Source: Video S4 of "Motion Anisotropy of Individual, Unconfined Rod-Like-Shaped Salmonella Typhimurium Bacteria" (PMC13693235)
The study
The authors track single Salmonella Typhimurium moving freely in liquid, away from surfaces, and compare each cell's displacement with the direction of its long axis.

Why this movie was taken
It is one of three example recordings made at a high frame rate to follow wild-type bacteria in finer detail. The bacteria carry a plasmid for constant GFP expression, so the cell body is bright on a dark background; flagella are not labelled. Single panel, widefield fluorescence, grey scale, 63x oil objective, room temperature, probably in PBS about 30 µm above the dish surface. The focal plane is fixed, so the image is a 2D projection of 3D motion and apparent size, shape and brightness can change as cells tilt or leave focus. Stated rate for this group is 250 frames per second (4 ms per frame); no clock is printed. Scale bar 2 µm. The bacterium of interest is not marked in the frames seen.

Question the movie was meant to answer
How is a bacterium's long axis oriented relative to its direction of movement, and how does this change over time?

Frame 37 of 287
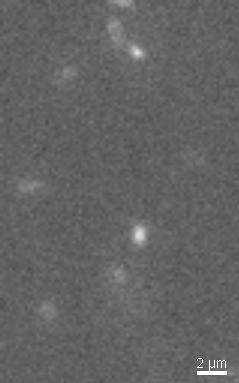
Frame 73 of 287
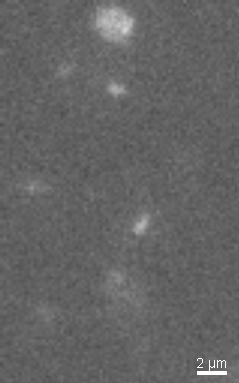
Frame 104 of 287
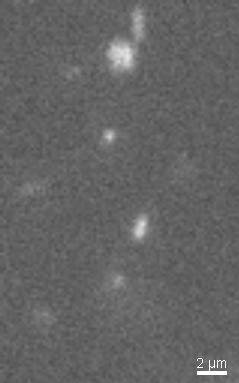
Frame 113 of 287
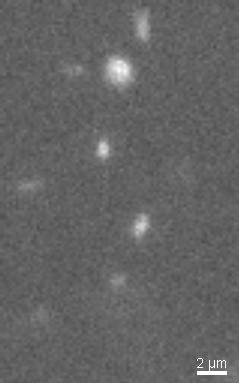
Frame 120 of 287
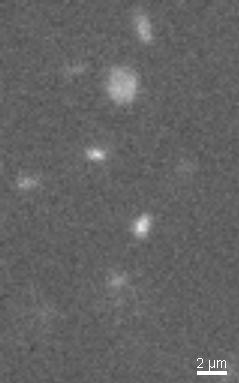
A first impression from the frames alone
Flat rod is displaced about 1.5 µm sideways while hidden by a passing swimmer. My notes treated the rod's motion as drift until about frame 144. On the contact sheets, however, it lies on the leading-swimmer side of the second swimmer's track before frame 50. It emerges at frames 99-107 roughly 1.5 µm to the other side, and nearly parallel to the swimmer's course. Bystanders not passed at close range move only a few tenths of a micrometre in a similar time, so diffusion alone looks unlikely. The rod had also shifted about 0.8-0.9 µm the opposite way while the leading swimmer passed (frames 1-37). Being pushed aside and aligned by a swimmer's body, bundle or near-field flow would explain this. Tracer displacement by swimmers is known; a single event between two free bacteria at 4 ms steps is less familiar. The glare hides the moment itself, and the rod later moves back without a neighbour, so weak self-propulsion remains an alternative.

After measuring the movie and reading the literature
Drifting bacterium shifts sideways as a swimmer passes
In 3 of 5 close passes measured, a drifting Salmonella moved 1.4 to 1.8 micrometres in about a quarter of a second while a swimming one went by, three to four times the usual wandering, but whether the swimmer caused it is not proven.

What cannot be tested comes first: no movie shows swimmers passing flagella-less cells, depth and flagella are invisible, and passes and windows were chosen after viewing. Cause is therefore inferred.

What is seen: a Salmonella cell lying flat near the top of the field is jostled by water until a second cell swims past. Its centre moves from about x = 117 to 140 pixels, 1.54 µm in 256 ms, almost exactly across the swimmer's path. The rod is not wholly hidden. The second half of the shift, frames 86 to 108, can be followed in image strips mostly outside the glare. Nothing is left at the old place, so it is very probably the same cell. All five bystanders moved only 0.3-0.45 µm meanwhile.

Parts of the first reading fail. The rod did not change sides, was already upright, and its shift past the leading swimmer, 0.64 µm, is ordinary.

For passive rods with the paper's coefficients, a net move this large in one given window has a probability of about 1%, but about one fifth of simulated tracks contain one somewhere. Alone, the event is only suggestive. Of five close passes measured, three stand out: this one; cell E in this movie, 1.44 µm where its earlier maximum was 0.63; and a bystander in si_007, 1.76 µm, a size no unpassed window of that length reaches. Two do not: the leading swimmer's pass, and si_006, which gives 0.42 µm on approach and a marginal 1.10 µm later.

More evidence points the other way. Two of the three large shifts are smaller than the largest unpassed window. Directions differ between cases, and E ended on the opposite side of its swimmer from where it began. The si_007 bystander moved up to 1.26 µm after its pass. The rod later moved 1.42 µm with no body beside it, although along its own axis, the easy direction, and it turned quickly at that stage. Weak propulsion remains possible.

I conclude that the shift is real and that a push by the passing swimmer is the likeliest cause, about 65%. Body, bundle and flow are not separated, and the claim reaches only these five passes in three movies. The source paper follows the swimmers and treats crossings as a tracking fault. The nearest paper opened shows beads kicked by single bacteria at an interface. What remains new is the setting, one free bacterium beside another in bulk liquid. My search covered open papers only.

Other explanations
Brownian motion alone (about 17%). For: 18-22% of simulated passive rods reach 1.54 µm in some 64-frame window of a 287-frame track, 1.5% of unpassed windows do, and cases and windows were chosen after viewing. Against: the rod's shift is across its long axis, the slow diffusion direction, coincides with a pass, and 3 of 5 passes are large.
Weak self-propulsion of the rod (about 15%). For: at f142-206 it moved 1.42 µm with no swimmer body adjacent. D parallel is higher at the 16-frame lag (0.92 at f1-33, 0.85 at f150-200), which hints at persistence. It turned quickly at f112-150 (rotational estimate 2.19 against 0.12 rad²/s at f1-33, same lag). Against: the later move is purely along its axis (-1.42 parallel, 0.01 across), unlike the shift at the pass. Short-lag D (parallel 0.33-0.76, perpendicular 0.08-0.55 µm²/s) resembles the paper's passive 0.64 and 0.32, not its active 2.4.
Different rod or fitting error (about 3%): old position empty afterwards, tracker tested on pasted rods.
Stage drift or bulk flow (under 1%): 5 of 5 bystanders disagree with it.
Body contact, bundle or flow: versions of the best explanation that these data cannot separate. The resolved half of the shift comes after the body has passed, which would suit a bundle or wake, but this is untested.

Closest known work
Nearest: PMC11509676 (opened). Colloids among Serratia marcescens at an air-water interface make large jumps from near-field contact, with bacteria preferentially behind the moving colloid within about 3 µm. Same: single bacterial encounters push a passive object. Differs: beads at an interface. Left as new: only the setting, a free rod-shaped cell passed by a sister cell in bulk liquid at 4 ms steps, 3 clear cases.
PMC4992151 (opened): Chlamydomonas entrains 1 µm beads over many micrometres, filmed at up to 500 fps; larger swimmer with front-mounted flagella, longer jumps.
PMC11116446 (opened): steric model of colloid kicks by run-and-tumble swimmers; cites Lagarde 2020 on bacteria-colloid collisions, which I could not open and which may be closer.
PMC10723115 (opened): theory of tracer motion as independent two-body scattering events.
PMC13086583 (abstract only): torque dipole of swimming E. coli.
PMC9535858 (abstract only): motile Pseudomonas disperses non-motile bacteria, population level.

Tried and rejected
A first joint fit of disc and rod ran away at f45-53 (rod swollen, pulled towards the leading cell) and was replaced by a fixed-shape fit with that cell masked. Strip tracking before f86 locked on to the disc and was discarded. Centroid tracking in other movies jumped to the swimmer near contact (si_006 around f125; si_007 f104-106), so only clear frames before and after were used. Rejected after testing: alignment by the swimmer, change of side, and a push from the leading swimmer. A leftover second rod was looked for and not found. Not run: the 43 fps movies, any flagella-less control, any depth estimate.

